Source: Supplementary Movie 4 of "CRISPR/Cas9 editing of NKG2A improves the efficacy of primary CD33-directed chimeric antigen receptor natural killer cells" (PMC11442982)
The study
The authors engineer primary human natural killer (NK) cells from healthy donors with a chimeric antigen receptor against CD33 (CAR33), with a CRISPR/Cas9 knockout of KLRC1 (the gene for the inhibitory receptor NKG2A), or with both, and test them against acute myeloid leukaemia cells.

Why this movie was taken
It is one of five live-imaging recordings: leukaemia cells alone, or with unmodified, KLRC1-knockout, CAR33 or doubly modified NK cells. This one shows CAR33-NK cells (KLRC1 not edited) with OCI-AML2 leukaemia cells at an effector-to-target ratio of 0.5:1. Viable OCI-AML2 cells are green (GFP); Annexin V dye labels apoptotic tumour cells red; NK cells are unstained and seen only in the grey transmitted-light image. Single panel, IncuCyte S3, 10x, fibronectin-coated well. The printed clock runs from 0 h to 26 h 30 min; the methods give one image per 30 min, but the file has about 41 frames, so the frame spacing is uncertain. Scale bar 400 µm; field 1.75 x 1.29 mm.

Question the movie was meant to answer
What happens to the number, arrangement and green and red signal of the leukaemia cells over time with CAR33-NK cells?

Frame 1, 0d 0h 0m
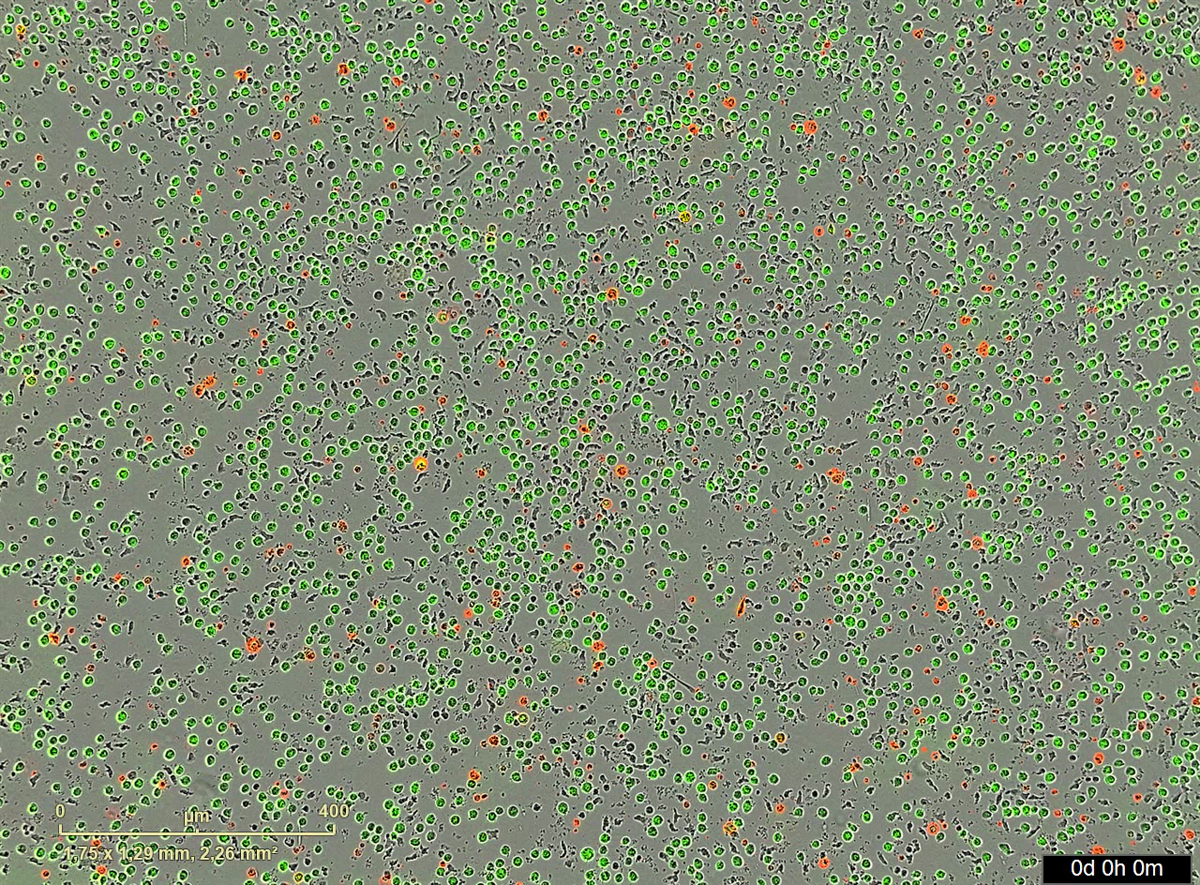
This well holds two human cell populations: OCI-AML2 leukaemia cells, which make GFP while viable, and donor NK cells carrying a receptor against CD33, a myeloid surface protein. When CAR33 binds CD33, it should trigger an immune synapse through which the NK cell releases perforin and granzymes; the target then activates caspases and exposes phosphatidylserine, which Annexin V binds. KLRC1 is intact, so NKG2A can still restrain killing when it meets HLA-E on the leukaemia cells. With about one NK cell per two targets, clearing the culture would require NK cells to kill serially, faster than the leukaemia divides.

At the start the leukaemia is largely alive and dispersed: round, GFP-bright cells lie singly or in small, loose groups across the field. Among them are smaller, unlabelled cells, many elongated and irregular, which are most likely NK cells already polarised and crawling on the fibronectin. Many touch targets, but contact at this density does not show that a synapse has formed. A scattered minority of cells and fragments bind Annexin V, a few still retaining GFP. These probably include deaths from handling or from contact before imaging began, and some small ones could be dying NK cells, so they set the baseline rather than demonstrate CAR-driven killing.

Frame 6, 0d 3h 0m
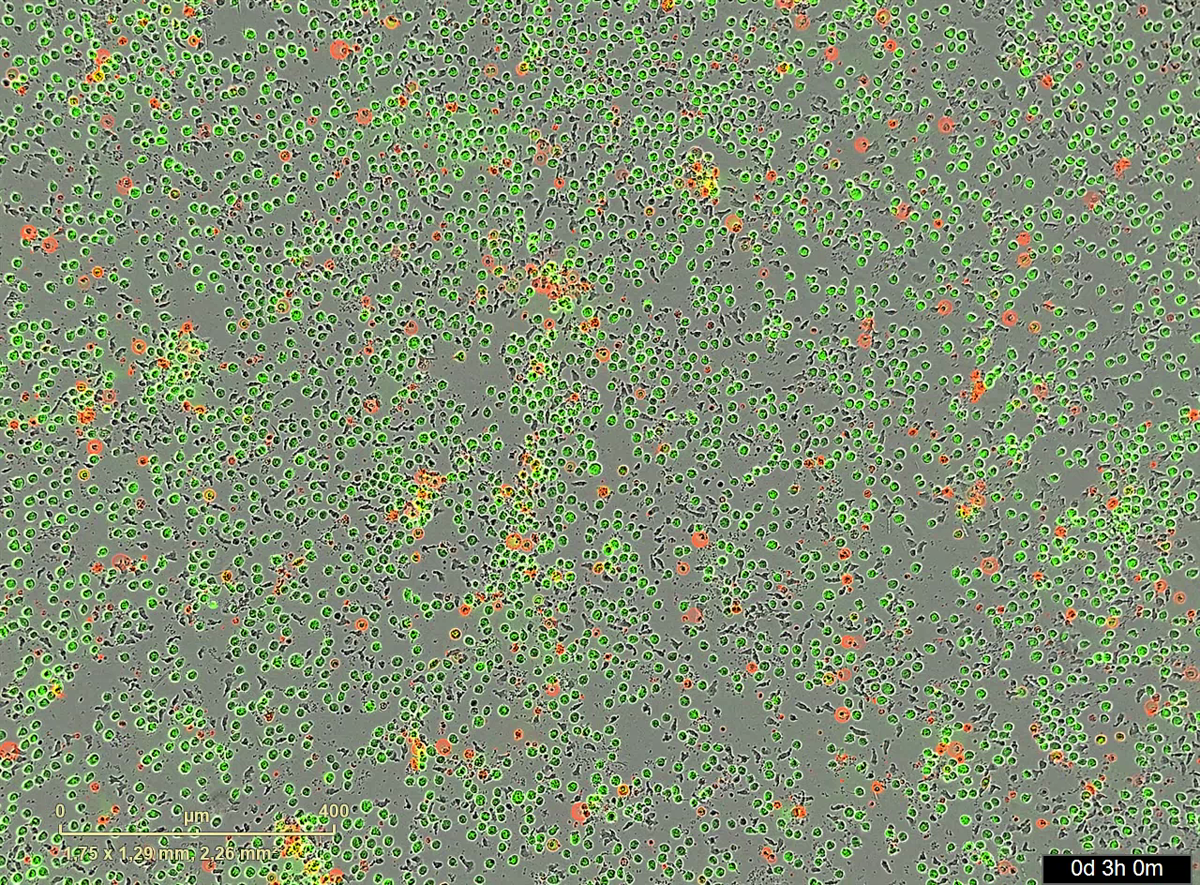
CAR33-NK cells and leukaemia cells are gathering into shared clusters, and death is starting to concentrate there, though most of the leukaemia is still alive. Small foci appear by about 1.5 h. By 3 h several compact aggregates hold GFP-bright cells, unlabelled cells and Annexin V-positive cells packed together. Probably, crawling NK cells adhere to leukaemia through integrins such as LFA-1 and tether several targets. CAR-CD33 binding may add to this but is not required, because unmodified NK cells in a companion well gather the leukaemia at least as early, whereas leukaemia alone stays dispersed. Mixed signal in a cluster may mean a dying cell that still holds GFP, or simply overlapping neighbours.

Other dying cells are now swollen, round and evenly Annexin V-positive with no GFP, larger than their living neighbours. Such ballooning suggests a breached membrane that leaks GFP and admits the dye, as expected from perforin damage or late apoptosis. The GFP-positive population has not thinned: countable cells rise by roughly 10%, from division, settling or brighter GFP. Any killing is so far outweighed, and this well alone cannot separate CAR-driven from natural NK killing.

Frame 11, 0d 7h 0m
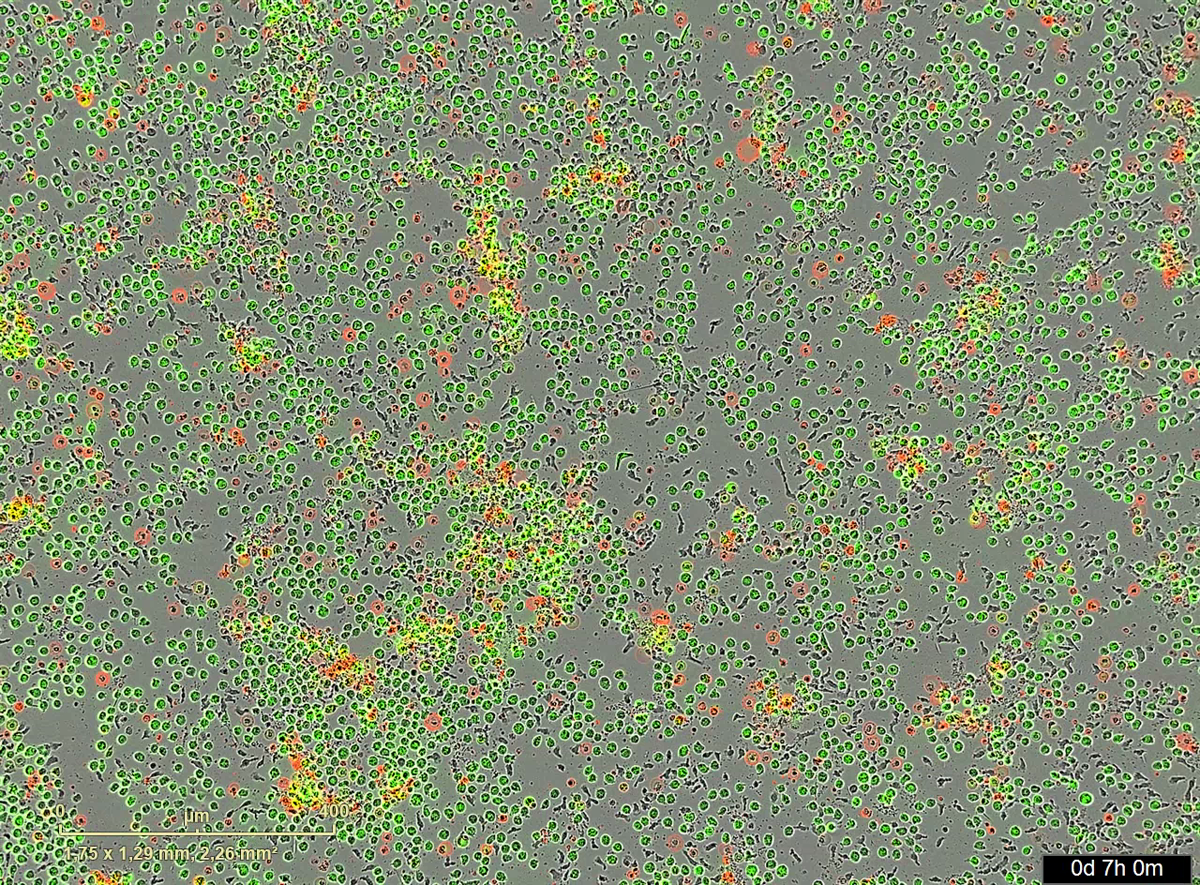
The CAR33-NK and leukaemia cells are shifting from scattered encounters to large shared aggregates. The small foci persist and drift until about 4.5 h, then are more numerous and broader by 6.5 h, with the unimaged gap hiding how they grew. By 7 h, several have cores of piled-up GFP-positive, unlabelled and Annexin V-positive cells, surrounded by looser, mostly living leukaemia cells, and more bare substrate lies between them. Motile NK cells probably drag tethered targets together, while activation may strengthen adhesion: in other work, NK-derived IFN-γ raises ICAM-1 on tumour cells, though it can also raise HLA-E, the ligand of the intact NKG2A brake.

Annexin V signal increasingly sits in these cores, consistent with local killing plus corpses trapped there. Stacking also intensifies both signals, so brightness does not count deaths. GFP-positive cells remain abundant in and between aggregates, and many elongated, presumed NK cells still lie outside them, so clustering is outpacing clearance.

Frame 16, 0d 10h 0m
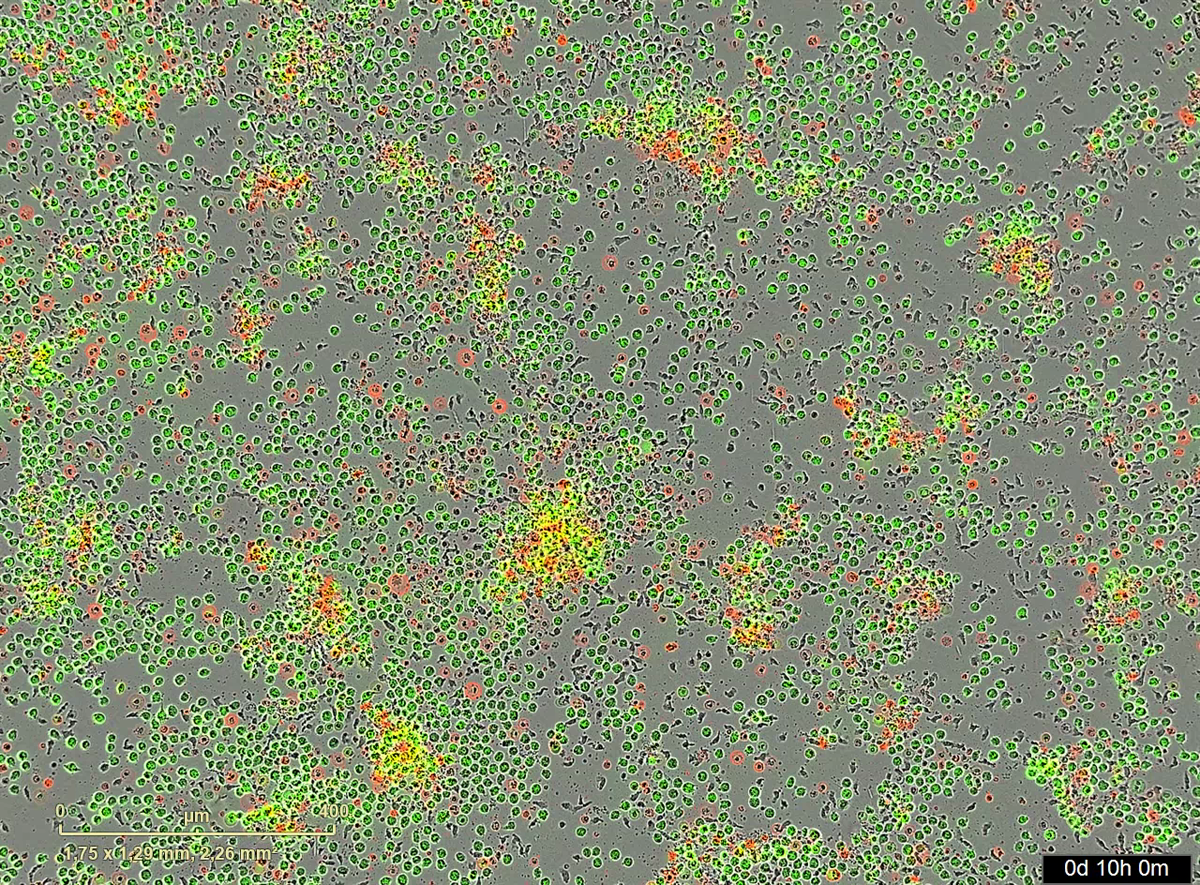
The shared aggregates are now merging and remodelling. The broad central cluster and its neighbours join into a long, loose band by 8 h, which has pulled into a dense mass by 9 h and is still compact at 10 h. That suggests crawling NK cells bridge the groups and reel them together, helped by adhesion between activated cells, though passive drift may contribute. The assemblies are not permanent: on the opposite side, a compact cluster seen at 7.5 h loosens into a string by 8 h, and its cells have regrouped by 10 h. The bonds are therefore probably weak enough for cells to exchange partners, as serial killing would require.

Annexin V-positive cells crowd the aggregates, but mixed with GFP-bright cells, so death there is incomplete. Living leukaemia remains abundant around them, while many elongated, presumed NK cells roam the widening bare areas without targets. Gathering explains most of that thinning; slow killing, possibly offset by leukaemia division, would leave the same picture.

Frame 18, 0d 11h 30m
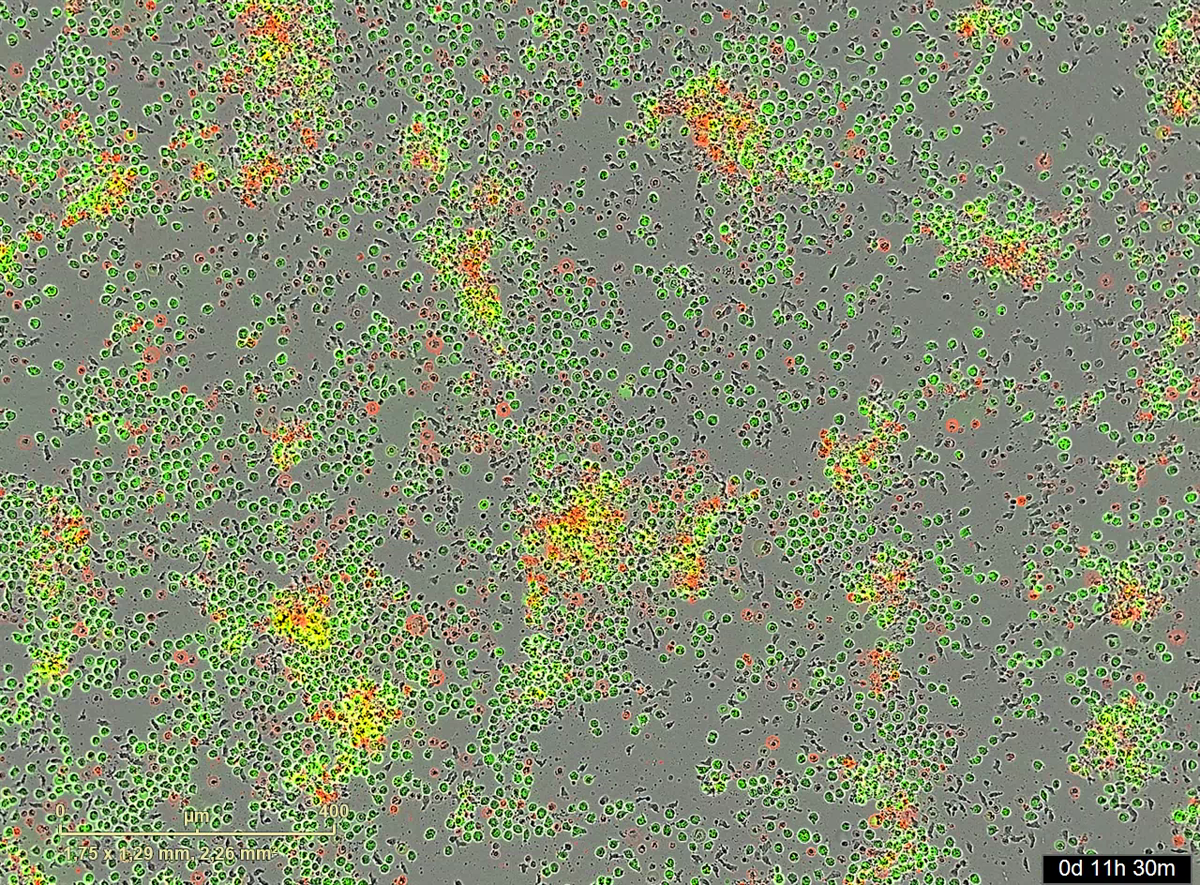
The shared aggregates keep exchanging cells and neighbours, and the living leukaemia outside them now thins clearly for the first time. The dense central mass has become looser and more irregular by 11 h, then between 11 h and 11.5 h the adjacent cluster moves several cell diameters closer and reaches its edge, with only loose cells between them. In the same half hour, two mixed clusters on the other side draw closer, after being farther apart at 11 h. Such short, reversible moves fit crawling NK cells pulling on weakly bonded targets, although medium flow or drift could also shift loosely attached leukaemia.

Free GFP-positive cells fall from about 1,670 to 1,370 between 10 h and 11.5 h, the steepest loss so far. The bodies spread from about 9 to 10% of the field, so recruitment could absorb many of these cells and killing cannot yet be separated from it. Annexin V-positive cells still crowd the cores, mixed with survivors. Around them, living leukaemia forms broad sheets with few dying cells, even where presumed NK cells are nearby. Killing therefore remains patchy, perhaps because of too few NK cells, slow detachment from dying targets or NKG2A restraint; this well cannot tell these apart.

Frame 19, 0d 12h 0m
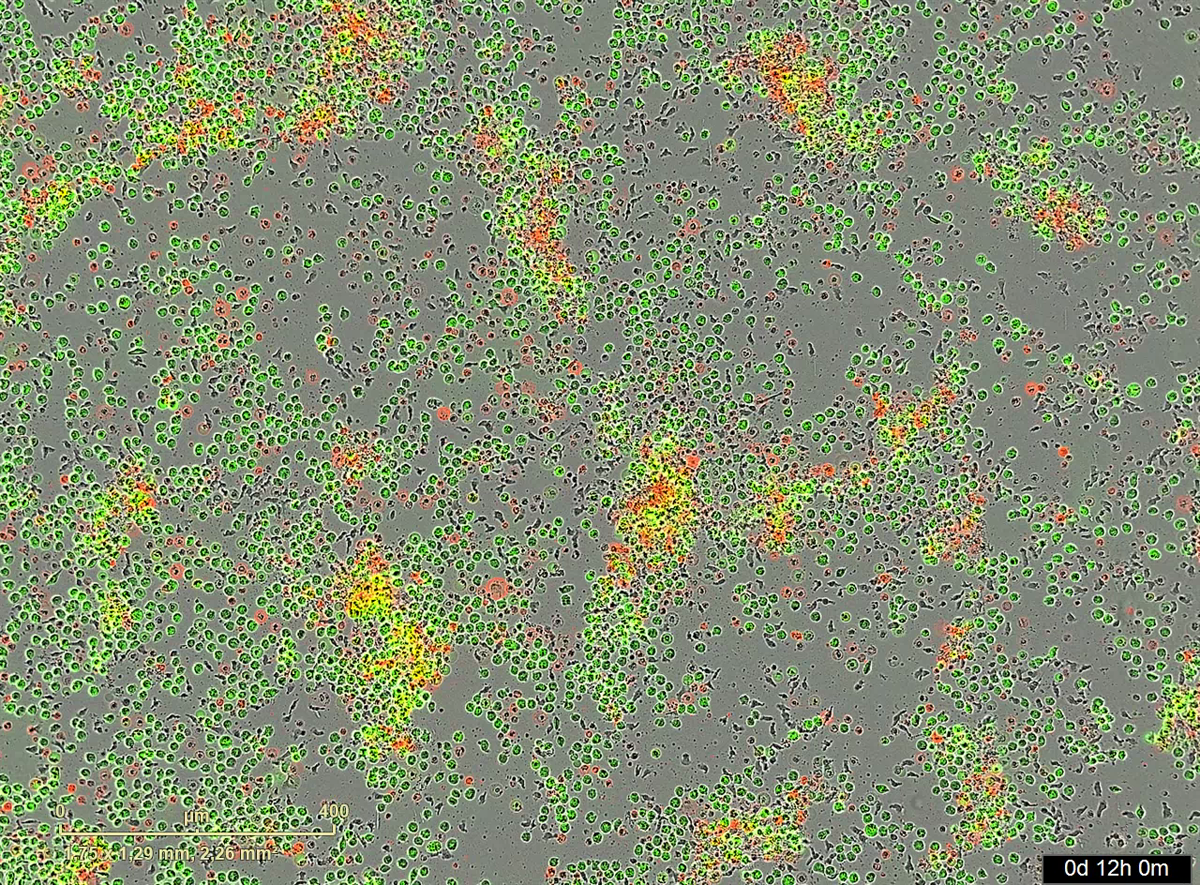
The shared aggregates are consolidating locally while the leukaemia between them holds its number. Nearly everything, including isolated swollen corpses, has shifted together by roughly 100 µm, so that common displacement probably reflects stage or well movement, not crawling. Relative to it, the two brightest mixed clusters have closed their gap and joined a smaller neighbour in one continuous mass. The central mass has also tightened, probably as NK cells and adhesive leukaemia cells pull on shared contacts, while the cluster at its edge keeps its own core.

Annexin V signal remains strongest in the bodies, still mixed with GFP, and its share of the central mass rises slightly, while sheets of GFP-positive cells persist between them with only scattered swollen, Annexin V-positive cells. Half an hour brings no measurable clearance: free GFP-positive cells stay near 1,400. Tighter packing can brighten both signals without new deaths, and many presumed NK cells remain outside the aggregates.

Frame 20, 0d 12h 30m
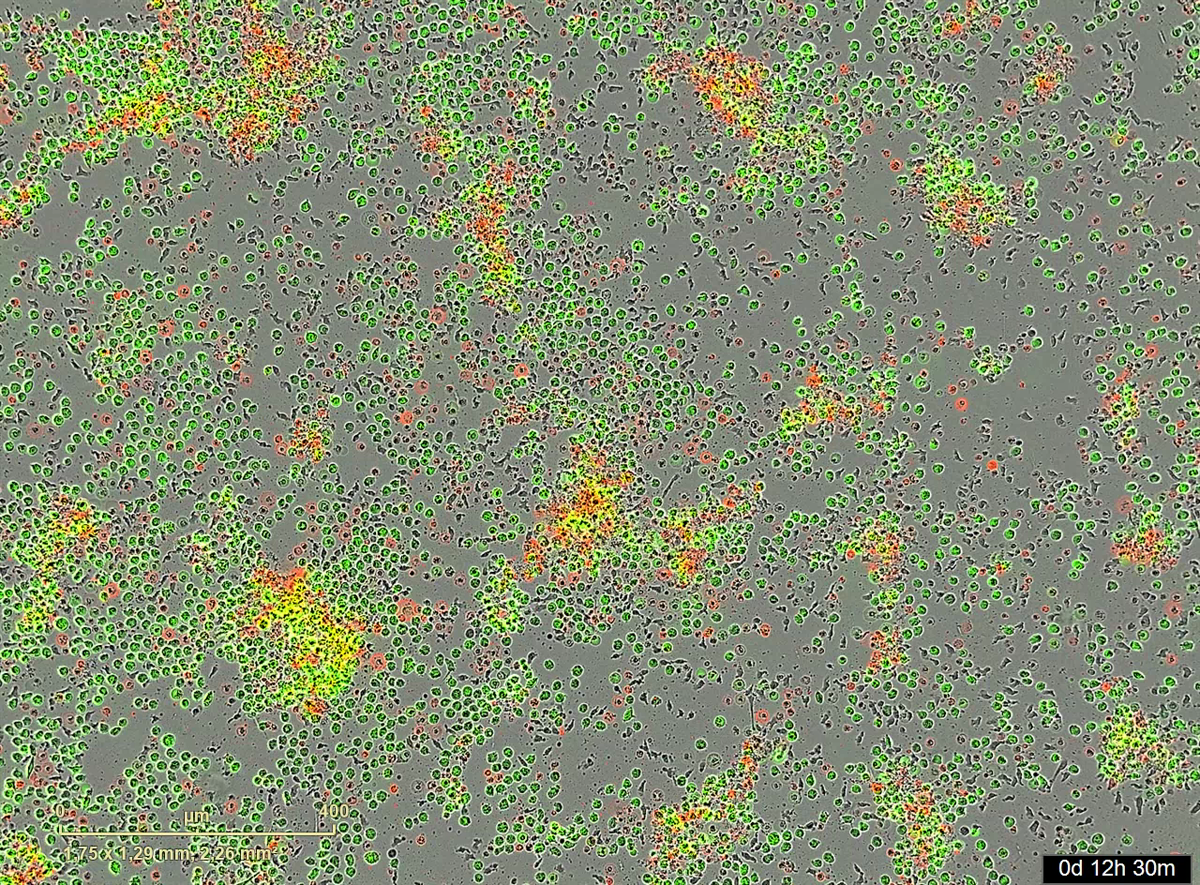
The mixed aggregates are contracting into rounder masses, with only a slight further loss of free leukaemia. Another common shift of about 100 µm carries even isolated swollen corpses, so it probably reflects the stage or well. Relative to it, the large mass formed by the 12 h merger has shortened from roughly 300 to 220 µm, and the waist between its former lobes has filled in. Part of the loose, mostly GFP-positive strand beside the central mass has apparently gathered into a compact clump, while the rest remains dispersed. The central mass's small neighbour has also moved slightly closer.

This local shortening fits motile NK cells and adhesive leukaemia cells pulling on many shared contacts, so the merger looks more than a momentary touch. The remodelled mass still mixes strong GFP and Annexin V signals, and the new clump is largely GFP-positive, so packing does not mean immediate death. GFP-positive sheets and unattached presumed NK cells persist outside, leaving killing incomplete.

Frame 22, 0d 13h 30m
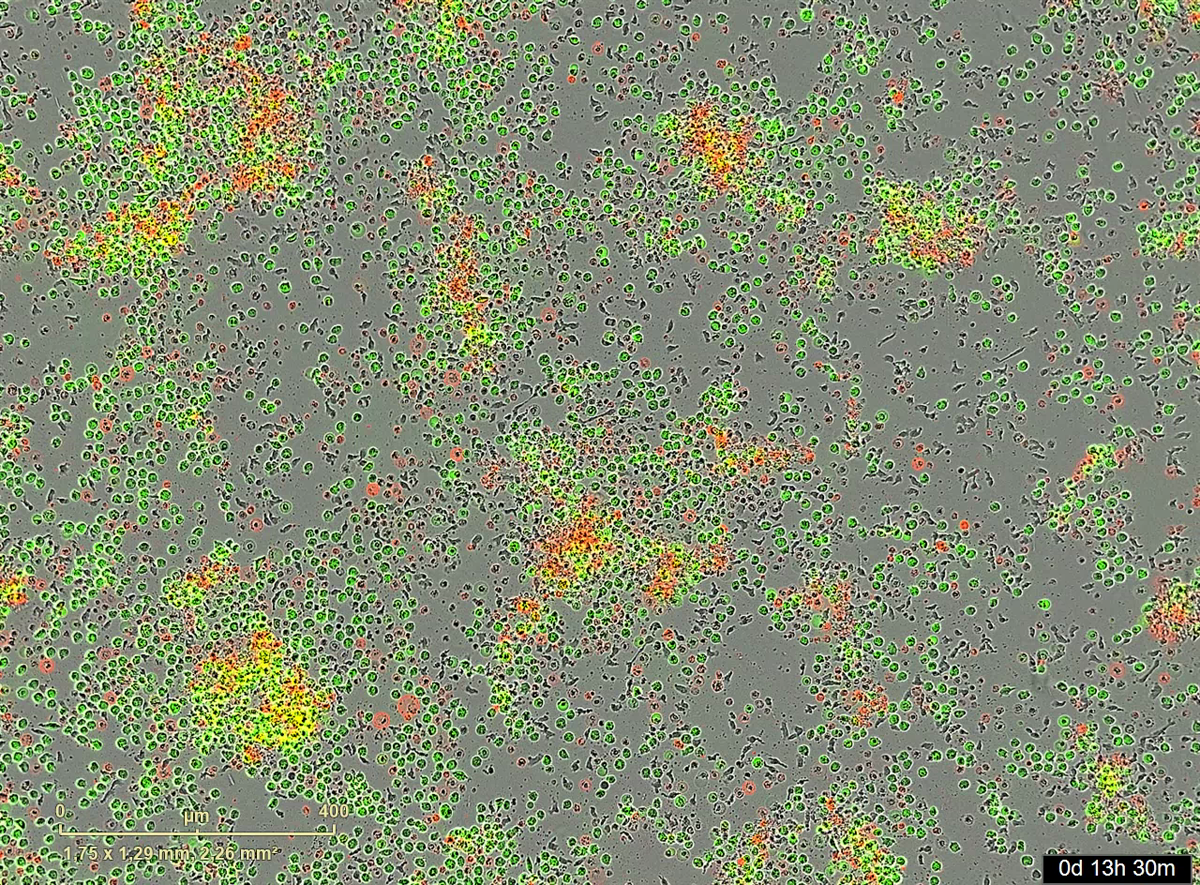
The aggregates keep trading cells: some contract and recruit neighbours while others come apart. Relative to another common shift of isolated corpses, the mixed cluster beside the central mass moves steadily closer, its separation falling from roughly 380 to 280 µm. Loose GFP-positive cells also gather around the central mass, leaving barer substrate behind. NK cells probably pull on tethered leukaemia cells here.

Elsewhere, the GFP-rich clump formed by 12.5 h loosens back into a strand, and a small mixed cluster still present at 13 h is no longer recognisable. The large corner aggregate opens up as one dense, mixed arm separates. The mass merged at 12 h stays together and becomes rounder, so shared bonds are durable in some groups only.

The central core now looks richer in Annexin V and poorer in GFP, continuing a gradual rise since about 10 h, which suggests local death more than altered stacking. Free GFP-positive cells drop another 7% or so in the hour, although the bodies together no longer spread, so slow killing probably contributes. Abundant living leukaemia outside still shows that clearance is only partial.

